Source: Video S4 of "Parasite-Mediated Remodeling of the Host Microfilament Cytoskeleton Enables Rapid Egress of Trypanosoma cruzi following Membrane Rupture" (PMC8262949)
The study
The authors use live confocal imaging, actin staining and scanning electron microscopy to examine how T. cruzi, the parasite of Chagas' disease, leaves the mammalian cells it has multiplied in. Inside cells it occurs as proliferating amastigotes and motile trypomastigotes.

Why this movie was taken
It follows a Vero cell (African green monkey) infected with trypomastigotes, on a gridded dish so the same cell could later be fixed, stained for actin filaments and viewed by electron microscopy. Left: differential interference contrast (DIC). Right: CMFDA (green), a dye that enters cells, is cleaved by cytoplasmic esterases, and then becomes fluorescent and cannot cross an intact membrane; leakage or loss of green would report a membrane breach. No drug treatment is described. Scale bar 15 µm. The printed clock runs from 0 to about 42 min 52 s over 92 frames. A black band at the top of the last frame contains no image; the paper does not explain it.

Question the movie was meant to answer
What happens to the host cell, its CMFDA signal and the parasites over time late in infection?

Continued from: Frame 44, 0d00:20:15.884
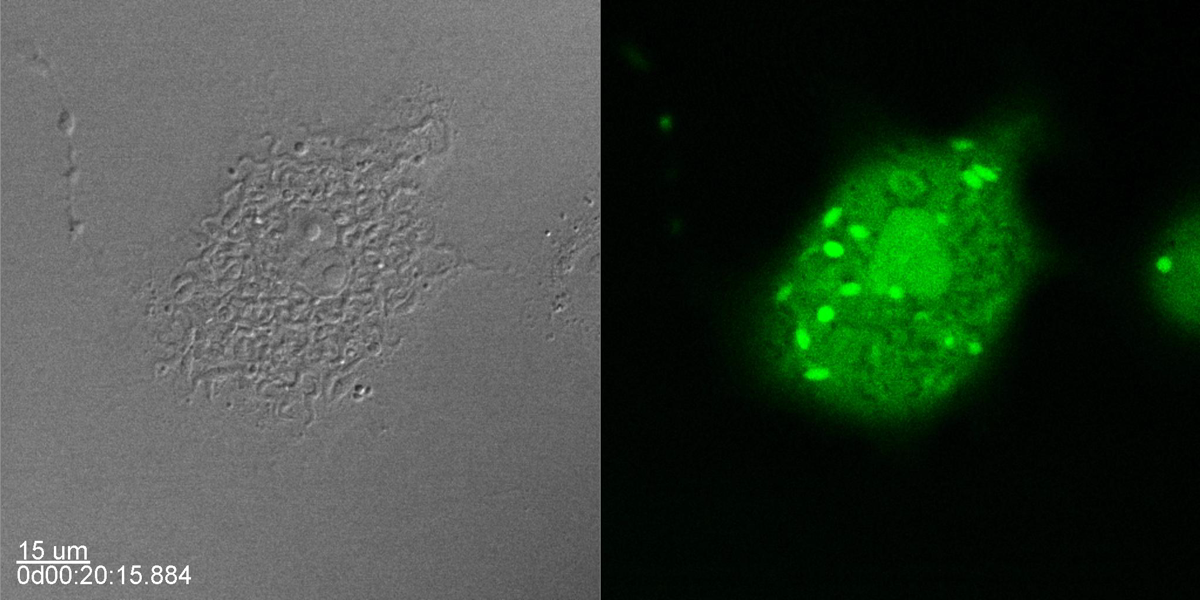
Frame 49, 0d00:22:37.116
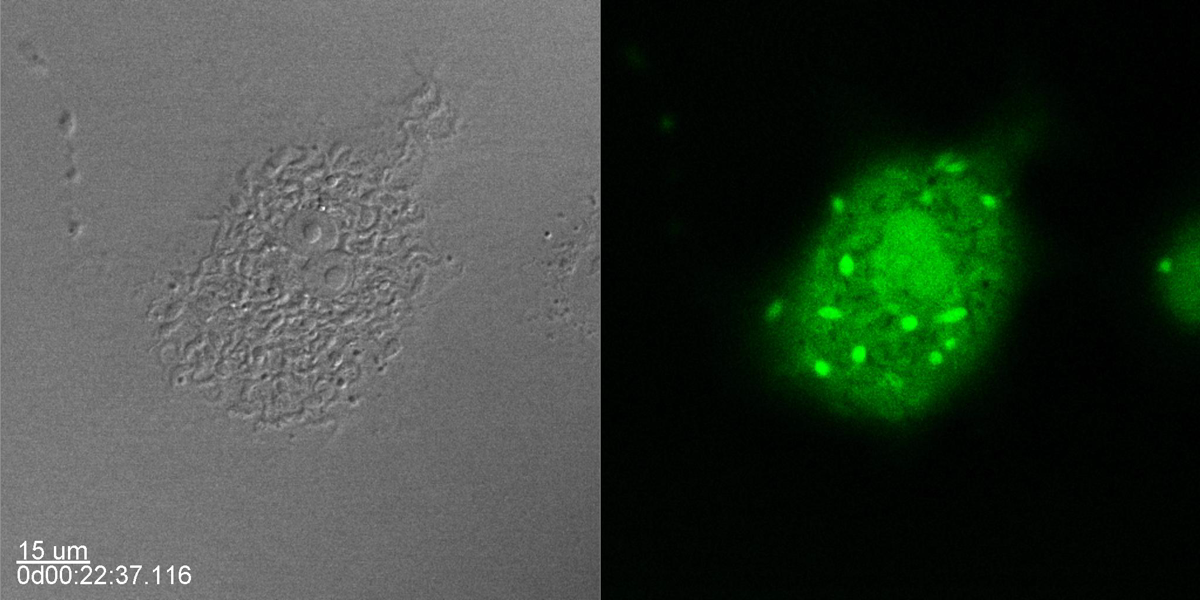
The host still contains its parasites and CMFDA, while trypomastigotes keep working into its thin ends. Their profiles in the upper-right extension change at every image, with the 20:15 loop already gone by 20:44 and a wavy tangle at the tip at 22:37; none is seen separating. The ring in the dye also disappears by 20:44 and does not return, which favours a coiled parasite over a stable vacuole.

A dye-bright spindle lingers at the left margin from about 21:40. At 22:37 it seems to lie outside the host's dye outline, but the outside strand dims too, so focus explains this better than exit.

Slender, curved bodies of intermediate brightness appear near the right margin at 20:44, 21:40 and 22:08. So some slender forms retain dye as well, though less than the bright ovals, and the parasites grade in dye content rather than falling into two clean groups. The topmost spindle, if it is the same one, shifts several micrometres, suggesting loose confinement rather than firm tethering, whereas one small lower-right spot stays fixed.

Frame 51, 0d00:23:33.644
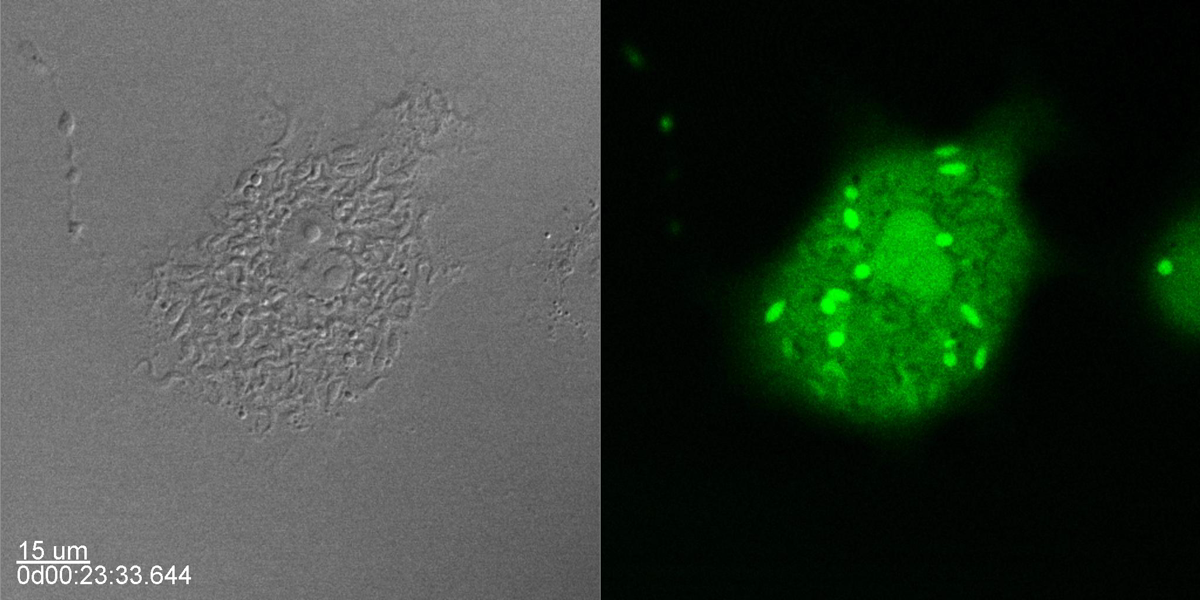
The host still contains its parasites and CMFDA, while trypomastigotes now bend into parts of the margin away from the upper-right extension. At 23:33 a curved profile loops beyond the main tangle at the upper left and a hook juts from the lower left, neither evident at 23:05. CMFDA four to five times the level in the medium covers both places. Both parasites therefore probably lie in thin sheets of host cytoplasm rather than outside, though a parasite resting just above such a sheet cannot be excluded.

The left-margin spindle that seemed to lie outside the dye at 22:37 has held its place and now sits within the host's faint outline, which supports focus over exit. The outside strand sharpens at the same time. Two spindles near the upper margin stay together while most others regroup, consistent with loose confinement there.

A ring about 7 µm across shows briefly below them at 23:05, so I was wrong that such rings do not return; its disappearance by 23:33 again fits a coiling parasite. More slender forms of intermediate brightness appear near the lower margin, supporting dye retention by some trypomastigotes.

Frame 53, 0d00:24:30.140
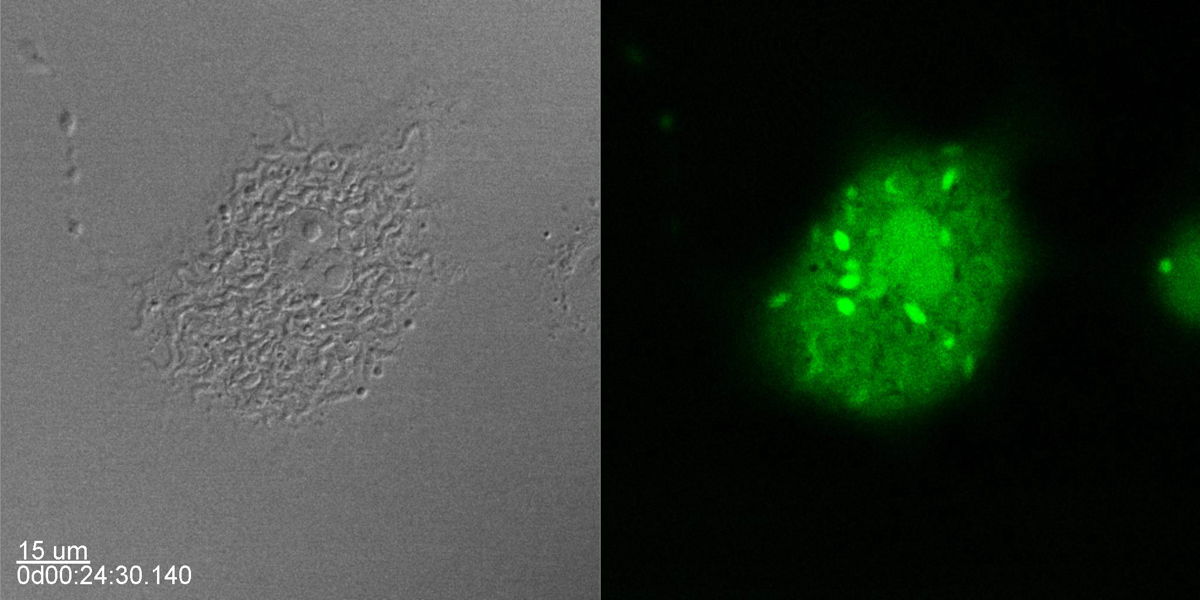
The host still holds its parasites and its CMFDA, and the parasites' access to its thin ends stays transient. At 24:01 a looped profile occupies the tip of the upper-right extension. By 24:30 the tip is mostly granular and a hooked profile lies nearer its base, perhaps the same trypomastigote turning back. Wavy profiles again project at the upper left. The dimmest CMFDA of that corner still reaches their tips, weakly but above the level in the medium, so they are more likely inside a very thin part of the host than outside it.

Two dye-bright ovals join the lingering left-margin spindle at 24:01 and leave within half a minute, while it stays. Near the upper margin, only the faint topmost spindle persists. Its brighter companion had left that position by 24:01, so my suggestion that both were confined there was too strong. A dye crescent around a round area about 6 µm across at 24:30 may be another coiled parasite.

Small round bodies without obvious CMFDA now stand out at the lower-right edge, perhaps droplets or vesicles. The outside strand dims with the host, so focus may have revealed them and again explains the weaker dye.

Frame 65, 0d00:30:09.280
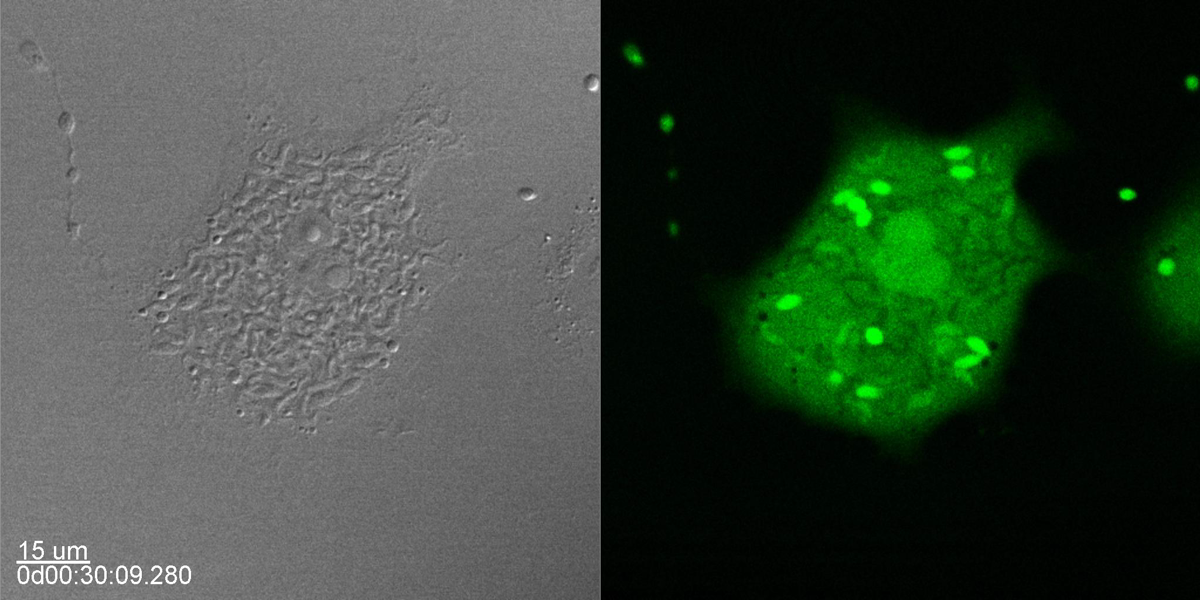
The host still holds its CMFDA and remains anchored to the dish while trypomastigotes churn inside it. At 30:09 its dye outline suddenly looks larger and angular, but the outside strand sharpens too, so the focus has probably moved closer to the dish rather than the cell having spread. The concave edges between pointed corners suggest a cortex under tension between adhesions. Dye fills the left, upper-left and upper-right corners, where parasites have been projecting, so most of those apparent projections lay over thin host cytoplasm. Parasites again work far into the upper-right extension at 26:23–27:19, without a visible exit.

The topmost spindle, faint through 29:12, probably corresponds to one of two bright bodies there at 30:09, so it may lie low in the cell. Small dark holes in the dye match round DIC bodies near the margins, favouring dye-excluding droplets or vacuoles.

A curved profile lies just off the right margin at 25:26, where there is no host dye, and is gone an image later. A curled body with faint dye and a long thin process lies free left of the host at 26:23, and two dye-bright ovals lie free toward the neighbour at 30:09. They are probably parasites, but their origin was not captured, so an unseen exit cannot be excluded.

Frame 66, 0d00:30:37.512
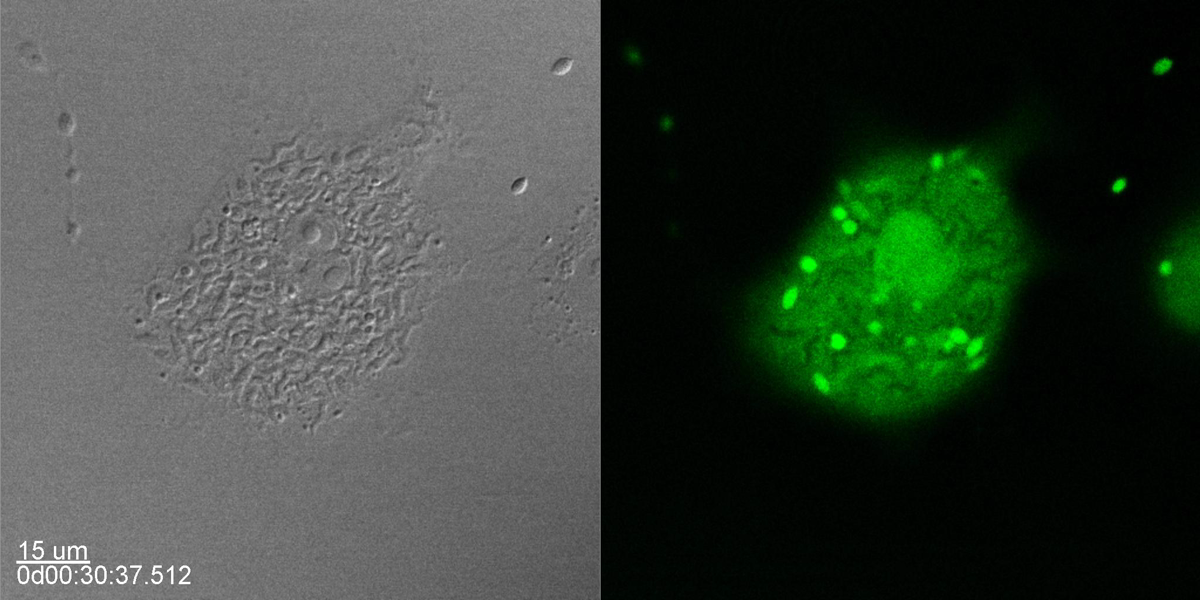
The host still retains its CMFDA and its parasites. Its angular dye outline of half a minute ago has given way to a smaller, rounder one just as the outside strand dims. This supports the focus explanation: probably a broad, cornered base anchored to the dish with a rounder body above, rather than a cell that spread and then retracted.

Several dye-bright bodies now look round, about 3 µm across, where most were spindles at 30:09. They are probably spindles tilted or seen end-on in the thicker part of the host; a change of form in 28 seconds is unlikely. The cluster of three near the upper left has broken up, while bodies persist at the lower right. Angular, wavy profiles push out along the upper-left edge, but no exit is visible.

The two free ovals shift the same way, by roughly 2 and 7 µm, without visible flagella, so they are probably drifting in the medium rather than swimming hard.

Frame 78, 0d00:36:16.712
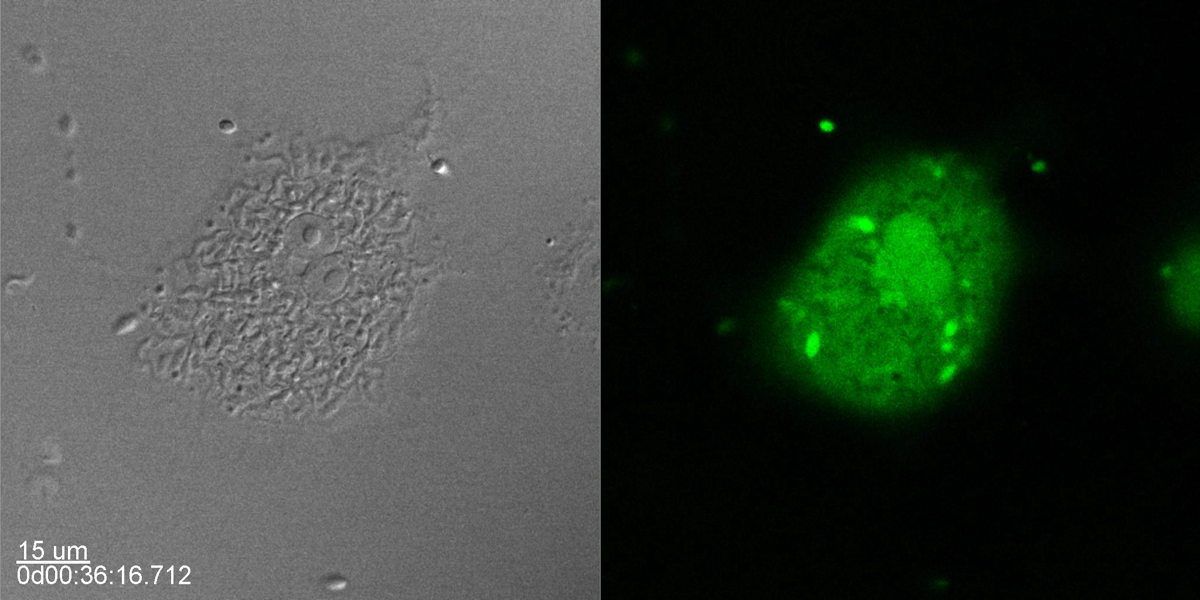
Free parasites now sweep past the host, while its membrane still holds CMFDA. Blurred bodies enter the medium below and to the right of it at 32:02, and from 32:30 several are in view there, most first seen well away from its edge. By 33:55–35:20 they are also near its margins and upper-right extension; fewer remain by 36:16. I favour arrival from another host outside the field, perhaps one that has opened. Slender bodies near the lower edge at 32:30–34:23 could instead have left this cell, but no crossing was captured.

The free forms include bright, broad bodies and thin, curved ones with weaker dye, which supports trypomastigotes holding some dye of their own. One of the two earlier ovals pauses beside the upper-right margin from about 32:02 to 33:55. It then probably moves off along the upper margin, away from the neighbour, by roughly 5–10 µm per image. A bright spindle well below the host moves the same way, so the medium is probably carrying both.

Fewer dye-bright bodies are visible inside, but the outside strand and neighbour dim too, so focus could explain this. Two clear outlines, each around a nucleolus-like body, strengthen the two-nucleus reading.

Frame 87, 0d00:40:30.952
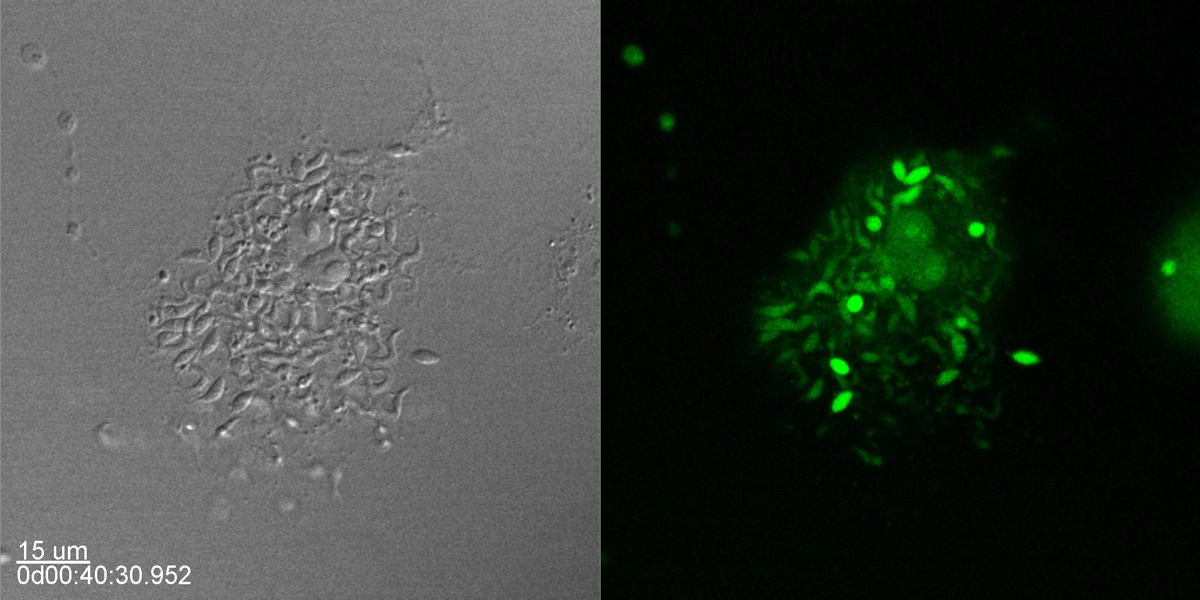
The host cell has lysed: its membrane can no longer hold the cytosol, and trypomastigotes are spilling out. CMFDA holds steady through 39:34, then the breach begins. At 40:02 tightly curled parasites fill a rounded bulge at the lower margin, a faint haze of dye spreads into the medium beyond it, and the cytosolic dye dims by about a fifth, most in the lower half. Focus cannot explain this, because the neighbour barely changes and the outside strand sharpens. Swelling may dilute some of the dye, but a first opening at the bulge fits better. By 40:30 about three quarters of the cytosolic dye is gone, so the loss is abrupt rather than a slow leak.

Curved parasites and blurred, out-of-focus bodies now extend beyond the same lower margin, supporting an opening there, although the tear itself was not resolved. Many parasites are still clustered where the host lay. The bright oval off the right side could have come from inside or from the medium.

Slender parasites now glow against the emptied host: they hold less dye than the cytosol did, within their own intact membranes. Two weakly labelled nuclei remain, settling the nuclear count; their dye is probably bound to protein. Whether parasite force or prior cortical weakening caused rupture remains unknown.

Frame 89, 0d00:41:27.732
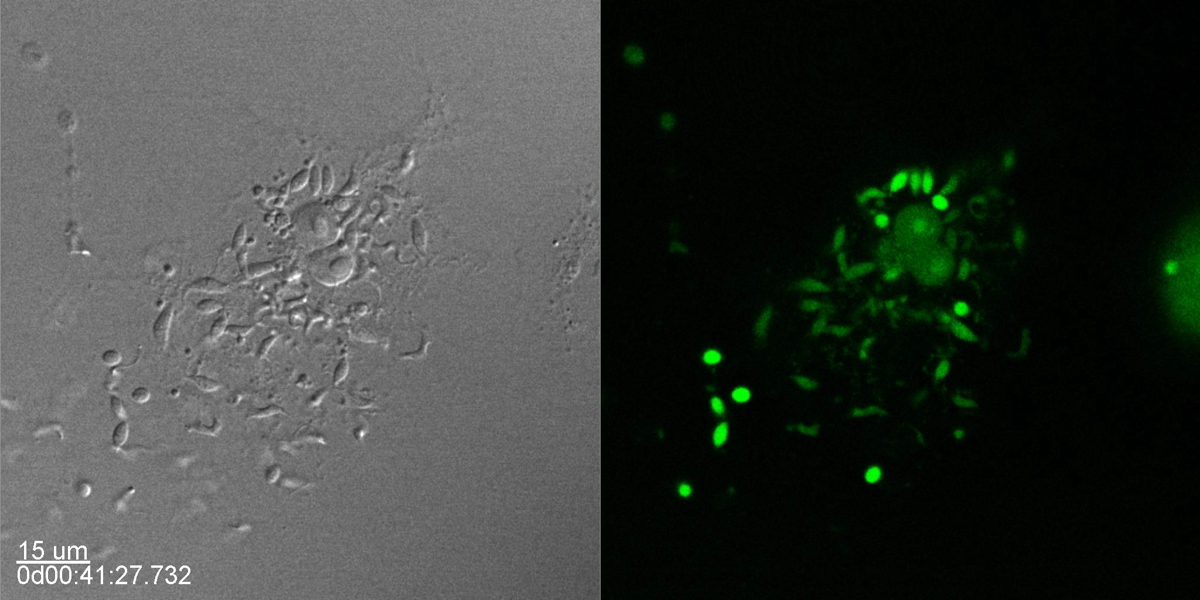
The lysed host is emptying downward from the margin where it bulged, as trypomastigotes scatter away from the two nuclei. By 40:59 parasites already lie well beyond the old lower and lower-left margins. By 41:27 wide gaps separate those still over the host's footprint, and more have spread into the medium. Few have spread upward, which fits a main opening on the lower side. The leftward part of the spread is weaker evidence, because free bodies around the intact host were already being carried left. Release takes more than a minute, and the parasites that linger may be held up by remnants of membrane and cytoskeleton.

The last diffuse cytoplasmic CMFDA drains over this minute, yet the nuclei keep their place and weak signal, fitting bound dye and a scaffold still attached to the dish. The granular upper-right extension also remains.

Slender parasites and bright ovals stay labelled outside, so their own membranes survived the rupture. Several bright ovals now sit in the lower-left medium; most probably came from inside, where fewer remain low in the host, but individuals cannot be traced.

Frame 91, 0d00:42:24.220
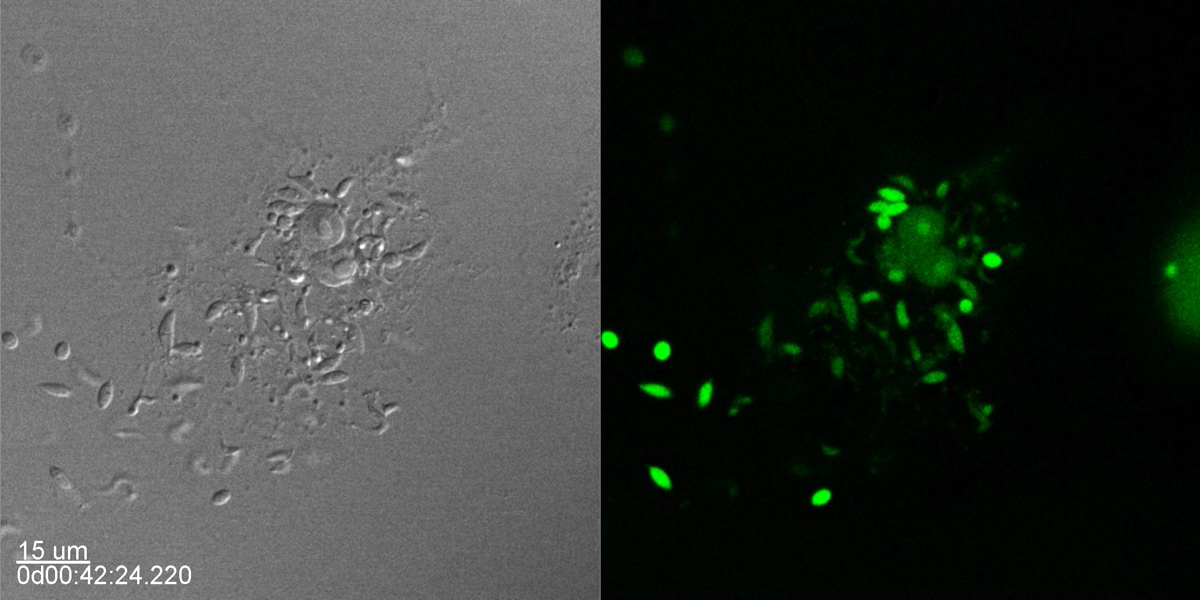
The ruptured host keeps losing trypomastigotes, but release is now patchy: some parasites leave while others stay caught in the remains. Fewer slender forms lie over the footprint's lower half, whereas a broad spindle at its left edge and a bright body beside the lower nucleus barely move over almost a minute. They are probably stuck to, or trapped in, residual membrane and cytoskeleton. Four dye-bright bodies crowd the upper-left side of the nuclei, which remain in place.

The bright bodies in the medium shift mostly leftward, several by roughly 10–20 µm, and some slow in the second half-minute. That shared shift, in the same direction as free bodies drifted before the host opened, suggests that fluid carries them. Some that looked round are now spindles about 6–7 µm long, best explained by tumbling. They and the neighbouring cell stay bright, so the membrane failure remains confined to this host, and the released parasites still hold their dye.

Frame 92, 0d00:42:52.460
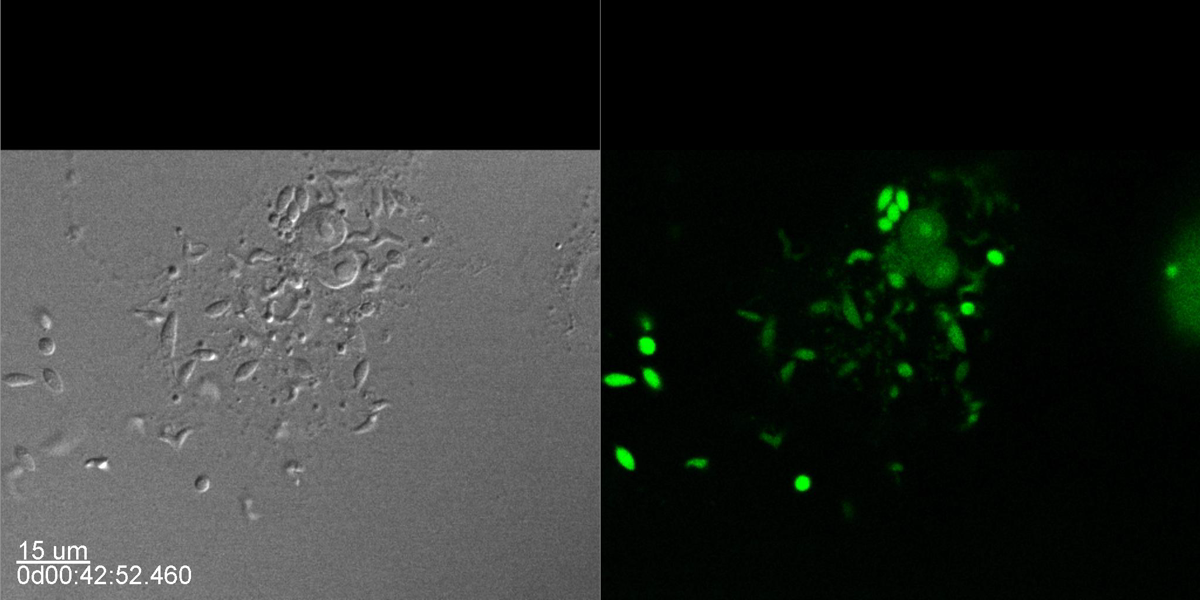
The ruptured host is now an anchored remnant that its parasites are leaving at different rates. Slender trypomastigotes have taken new curved positions around the two nuclei within 28 seconds, so they are probably still motile. Several broader dye-bright bodies beside and below the nuclei, and the spindle at the footprint's left edge, hardly move, strengthening the case that some are caught in residual membrane or cytoskeleton. The cluster beside the upper nucleus has stayed together while its spindles swung upright, as if tethered at one end to each other or to debris.

Bright bodies in the medium shift left and slightly upward together, by roughly 4–11 µm, again favouring fluid carriage. They and the neighbour remain bright, so membrane failure is still confined to this host. The missing upper strip hides the extension's outer part, so its fate is unknown.

For this cell, exit followed an abrupt loss of membrane integrity after about 40 minutes of retention; what triggered it remains unresolved.

